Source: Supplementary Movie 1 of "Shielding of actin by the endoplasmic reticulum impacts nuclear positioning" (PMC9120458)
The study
The authors scratch-wound serum-starved cultures of NIH3T3 mouse fibroblasts, stimulate them with the serum lipid LPA, and ask whether ER shape and distribution matter for where the nucleus sits. They deplete ER-shaping proteins, including Climp-63, by siRNA.

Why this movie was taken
It is the control (scramble siRNA) for a matching Climp-63 siRNA movie. It shows an LPA-stimulated wound-edge cell stably expressing GFP-KDEL, which marks the ER; the authors also used this signal to follow nuclear position. Single panel, wound edge towards the top. Colours are a heatmap of GFP-KDEL intensity, not separate markers; no colour key is given. Live spinning-disk confocal; the related figure uses maximum projections of z-stacks, probably the case here too. The printed clock runs 00:00 to 01:55, read as h:min, 24 frames, about 5 min apart. No scale bar.

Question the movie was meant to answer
After LPA, do the distribution of the ER signal and the position of the nucleus change over time, and if so, are the two related?

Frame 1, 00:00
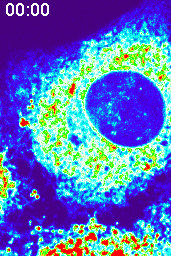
This wound-edge fibroblast has one continuous membrane system: perinuclear ER sheets, peripheral tubules and the nuclear envelope, whose lumen is shared with the ER. GFP-KDEL fills that lumen, so it reports where ER is dense and leaves the nucleus as a dark, outlined disc. In starved fibroblasts, other work shows that LPA activates Cdc42 and drives rearward actin flow, which pulls the nucleus back through nesprin-2G and SUN2 while the centrosome stays near the cell centre. Climp-63 holds ER sheets open and binds them to microtubules. The experiment asks whether ER distribution also helps set nuclear position; with scramble siRNA, this cell should show the normal response.

At the start, the nucleus is round and roughly midway between the wound-facing edge and the rear. Dense ER surrounds it, with a substantial band in front and more at the flank and behind, so the ER is not yet clearly biased to one end. The signal thins toward the margins, where the cell is probably flatter and the ER sparser. A paler pocket beside the nucleus may be the centrosome–Golgi region, but neither is labelled. Faint specks over the nucleus are probably ER above or below it, collapsed by projection. Brighter neighbours behind probably express more reporter.

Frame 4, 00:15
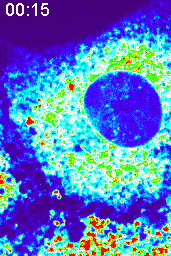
The ER is remodelling within the cell while the nucleus has not yet moved. The nucleus wavers slightly at 00:05 and 00:10, then ends essentially where it began in relation to the front and rear of the cell, with its outline unchanged. Any LPA-driven rearward pull is therefore not yet producing net displacement.

Around it, the dense ER on the flank loosens into a more even mesh, and more GFP-KDEL signal reaches the once sparse wound-facing flank, while the cell margin holds its place. Directly ahead of the nucleus the outer ER thins slightly, and ER fills more of the rear corner, so the spread is not purely forward or backward. A dense cap still hugs the front of the nucleus, but the ER next to the envelope is no denser overall than at the start, so ER is not yet gathering around the nucleus.

Tubule extension along microtubules could explain this, but microtubules are unlabelled. Flattening of the cell could also thin the projected signal at the flank. So far, ER rearrangement without nuclear displacement shows the two need not move in step, but does not show which drives which.

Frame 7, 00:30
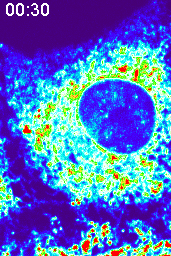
ER is starting to gather around the nucleus, while the nucleus itself has not clearly moved within the cell. The nucleus does step rearward between 00:25 and 00:30, but the wound-facing margin and the neighbours step by a similar amount in the same five minutes. Most of this is therefore a shift of the whole field, and the distance from nucleus to wound margin hardly changes. Any LPA-driven pull is still giving little or no net displacement.

The ER change is different, because it happens relative to the nucleus. The smooth front cap breaks into dense patches that settle closer to the envelope, and similar patches appear behind. From 00:25 the share of very dense ER in a narrow collar around the nucleus rises from about an eighth to a fifth, while ER farther ahead thins. A bright cluster also slides along the rear margin as ER fills more of the corner.

This looks like ER drawing in from the front towards the envelope. Sheet stacking next to the nucleus, retrograde ER transport along microtubules or thickening of the cell around the nucleus could all produce it. The nucleus cannot have dragged this ER into place, since it has barely moved.

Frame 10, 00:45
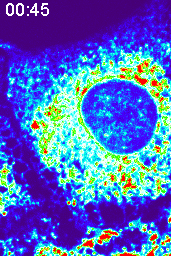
ER keeps condensing around the nucleus while the nucleus holds its place. The nuclear front and rear borders stay where they were at 00:30, and a small sideways shift in the last five minutes is shared by the neighbours.

The ER next to the envelope grows denser: about a quarter of the narrow perinuclear collar is now very dense, up from a fifth. Ahead of the nucleus, dense patches gather against the envelope on the side opposite the flank, while patches also persist behind, so the gathering is perinuclear rather than rearward. Over the same interval, the ER farther towards the wound margin thins. On the rear flank, the bright spot closes on the nucleus by about a tenth of a nuclear diameter, and the small cluster at the rear corner is left outside the dense region among sparse tubules.

The flank is probably retracting or thinning, perhaps through actomyosin contraction, although the neighbour beside it shifts the same way and retrograde ER transport along microtubules would look similar. The order matters here: perinuclear ER accumulates before any clear nuclear displacement, so it is not simply a consequence of the nucleus moving.

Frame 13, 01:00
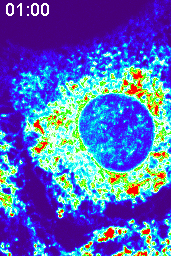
The nucleus now begins a clear rearward movement within the cell. It travels about a fifth of its diameter in 15 minutes, with progress at every step. The wound-facing margin holds nearly still and the neighbours behind do not shift with it, so this is real displacement, in the direction expected of the LPA-driven actin pull.

The perinuclear ER goes with it. The dense patches in front of the nucleus follow it back, leaving a wider zone of sparse ER behind the wound-facing margin. The dense ER's rear border barely moves, so ER behind the nucleus occupies a narrower band with bright patches, perhaps compressed. The collar around the envelope stays as dense in front and becomes denser behind and on the side opposite the flank. ER also refills the rear flank, reversing the earlier withdrawal, and the small corner cluster moves rearward and outward.

The bright flank spot stays nearly fixed, so coupling looks local to the perinuclear ER rather than cell-wide. Rearward actin flow could carry nucleus and attached ER together, but ER pulling or pushing on the nucleus would look similar. The ER collar was already dense before this movement began, which permits, but does not show, a role for it.

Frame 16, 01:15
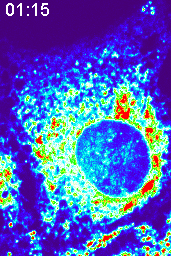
The nucleus is now in its fastest rearward phase so far. It moves back by about a third of its diameter, with steps growing from 01:00 to 01:15, while the wound-facing margin stays put.

The whole dense ER now moves back too, but unevenly. The front patch keeps pace with the nucleus, almost touching the envelope. The flank spots and the rear border of the dense ER shift roughly half as far. The nucleus is therefore gaining on the ER behind it, whose patches become pressed into a thin arc along the envelope on the side opposite the flank, where the perinuclear ER brightens most. About a third of the whole collar is now very dense. Sparser mesh remains ahead, ER extends into the rear corner, and on the side opposite the flank the front of the cell thins and opens into gaps.

The unequal displacement fits a pull acting at or near the nucleus that drags attached ER, probably by actin flow, although broader cytoplasmic flow or rear spreading could contribute. The flank's motion shows that coupling now extends beyond the perinuclear ER. ER is thus accumulating around the moving nucleus rather than simply trailing behind it.

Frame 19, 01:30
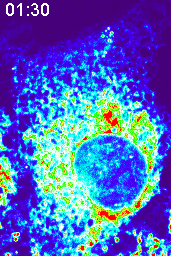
The nucleus keeps moving rearward but slows, its steps shrinking from a tenth of its diameter to about a third of that. It covers about a fifth of a diameter in all. From 01:20 the wound-facing margin starts to advance, by about a tenth of a nuclear diameter, so front and nucleus are now separating from both ends.

ER remains dense on both faces of the nucleus. The mesh ahead thickens and reaches farther towards the wound along the middle of the cell, while it clears from the front corner opposite the flank, where the cell side probably retracts. The front patch stays against the envelope but slides toward the flank, so perinuclear ER can slip around the nucleus. Behind, bright ER gathers in a crescent, and by 01:25 mesh reaches farther back as the neighbour's process withdraws, though neighbouring ER may overlap there. ER thus extends both ways as the nucleus decelerates, which passive dragging by the nucleus does not readily explain. Cell spreading or ER transport could contribute.

An unidentified punctate cluster travels steadily along the wound margin toward the flank, staying just inside the edge, without slowing with the nucleus. Movement along the cell front therefore probably continues as the nucleus nears a resting position or meets resistance behind.

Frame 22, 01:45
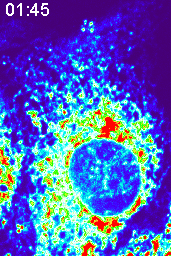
The cell front now advances while the nucleus stays near its rear position. The middle of the wound-facing margin moves forward by a further tenth to sixth of a nuclear diameter, drawing the front into a wedge. The nucleus barely moves until 01:40, then steps toward the flank by just under a tenth of its diameter, with a smaller rearward shift. The neighbour behind makes much of the same sideways step, so only part of it is movement within the cell.

The ER keeps redistributing while the nucleus stalls. The front-flank mesh spreads past its former side border and opens into sparse fragments, probably as that region widens and thins. Close to the nucleus, by contrast, ER thickens again: the front patch enlarges and the rear crescent gathers into clumps, while the rear mesh fills, though neighbouring ER may overlap there. The front patch recedes with the nucleus but does not follow it sideways, supporting local slippage.

Perinuclear ER thus goes on accumulating after rearward movement has largely ended, as the periphery thins. Continued inward ER transport or sheet stacking could do this, but thickening of the cell body as the front spreads would look similar. The punctate cluster moves sideways and then forward with the advancing margin, so material at the edge travels with the protruding front.

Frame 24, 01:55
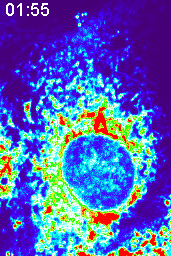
The nucleus's rearward journey has stopped, and what remains is a slow slide toward the flank. It shifts sideways by about a tenth of its diameter, over both five-minute steps, while the neighbours shift much less in that direction. Its small move back toward the wound is shared by the neighbours, so it is a shift of the field or of the whole layer rather than movement within the cell.

Perinuclear ER reaches its densest state, with nearly half of the collar around the nucleus now very dense and the increase strongest in front and on the flank. The ER still responds differently on each side. The front patch moves sideways with the nucleus and spreads along the envelope, while the rear clumps merge into one dense mass that lags behind as the nucleus slides past. ER–nucleus coupling is therefore local and changeable, since the front patch had slipped at 01:45. ER-poor gaps widen toward the wound, probably as the front thins.

Overall, this control cell moved its nucleus rearward as ER accumulated around it and thinned toward the wound. The accumulation began before the nucleus moved and continued after it stopped, so the two are related but not in lockstep, and causation needs the Climp-63 comparison.

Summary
In this fibroblast, GFP-KDEL reports the ER, a network continuous with the nuclear envelope. In LPA-stimulated fibroblasts, other work shows that rearward actin flow pulls the nucleus back (PMC13282567); actin is unlabelled here.

The nucleus starts near mid-cell, surrounded by dense ER. Until 00:45 it makes no clear movement within the cell; a small step at 00:30 is shared by the margin and neighbours. It then moves back steadily, fastest at 01:00–01:15, slows by 01:30 and stops near 01:40. It ends about four-fifths of its diameter behind its start. The wound-facing margin holds until about 01:20, then advances, so the space between nucleus and front roughly doubles.

ER gathers around the nucleus throughout. From about 00:25 it condenses onto the envelope as ER toward the wound thins, and very dense ER rises from about an eighth of a narrow perinuclear collar to a quarter by 00:45 and nearly half by 01:55, in front of the nucleus as well as behind. Local coupling is probable but changeable: some perinuclear ER travels with the nucleus, while other patches slip around it.

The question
Largely yes for the changes; only partly for their relation. The nucleus moves rearward, and ER accumulates around it (compare 00:00, 00:45, 01:15 and 01:55). The dense ER lies farther back in the cell at the end because it surrounds a nucleus that has moved, not because it collects only behind it.

They are not in lockstep. ER accumulation begins about 20 minutes before clear nuclear movement and continues after it stops, so nuclear dragging alone does not explain it. This allows an ER influence on position, but shared actin forces, or thickening of the cell around the nucleus, fit too. The heatmap saturates, and neighbouring ER may overlap at the rear. In the matching Climp-63 siRNA movie, the nucleus shows no comparable rearward shift and the collar gains less dense ER, hardly any behind the nucleus. That fits a role for Climp-63, but it is one cell per condition, so cause needs more cells.

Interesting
1. GFP-KDEL signal over the nucleus rises, from scattered specks at 00:00 to a haze by about 01:00 that is brightest at 01:55, as its outline narrows slightly. ER could be accumulating above or below the nucleus, or in envelope folds, perhaps as the nucleus gets taller. Signal over the whole field does not rise, so display scaling is an unlikely explanation, but the cause is uncertain. Unprojected z-stacks with labelled lamin would test this.

2. Dense ER coalesces into large masses at the front and rear of the nucleus by 01:55. These could be stacked sheets that resist or transmit force, or simply thicker cytoplasm. I am confident of the clustering but not its role. A sheet marker with a cytosolic volume marker, then local laser cutting of the ER, would test it.

3. A punctate cluster enters along the wound margin at 01:10, runs toward the flank just inside the edge, and from about 01:40 moves forward with the advancing front, while the nucleus stays back. This suggests movement at the edge independent of the nucleus. Its identity, and even whether it belongs to this cell, is uncertain. Organelle, microtubule and membrane markers, with brief nocodazole treatment, would help.

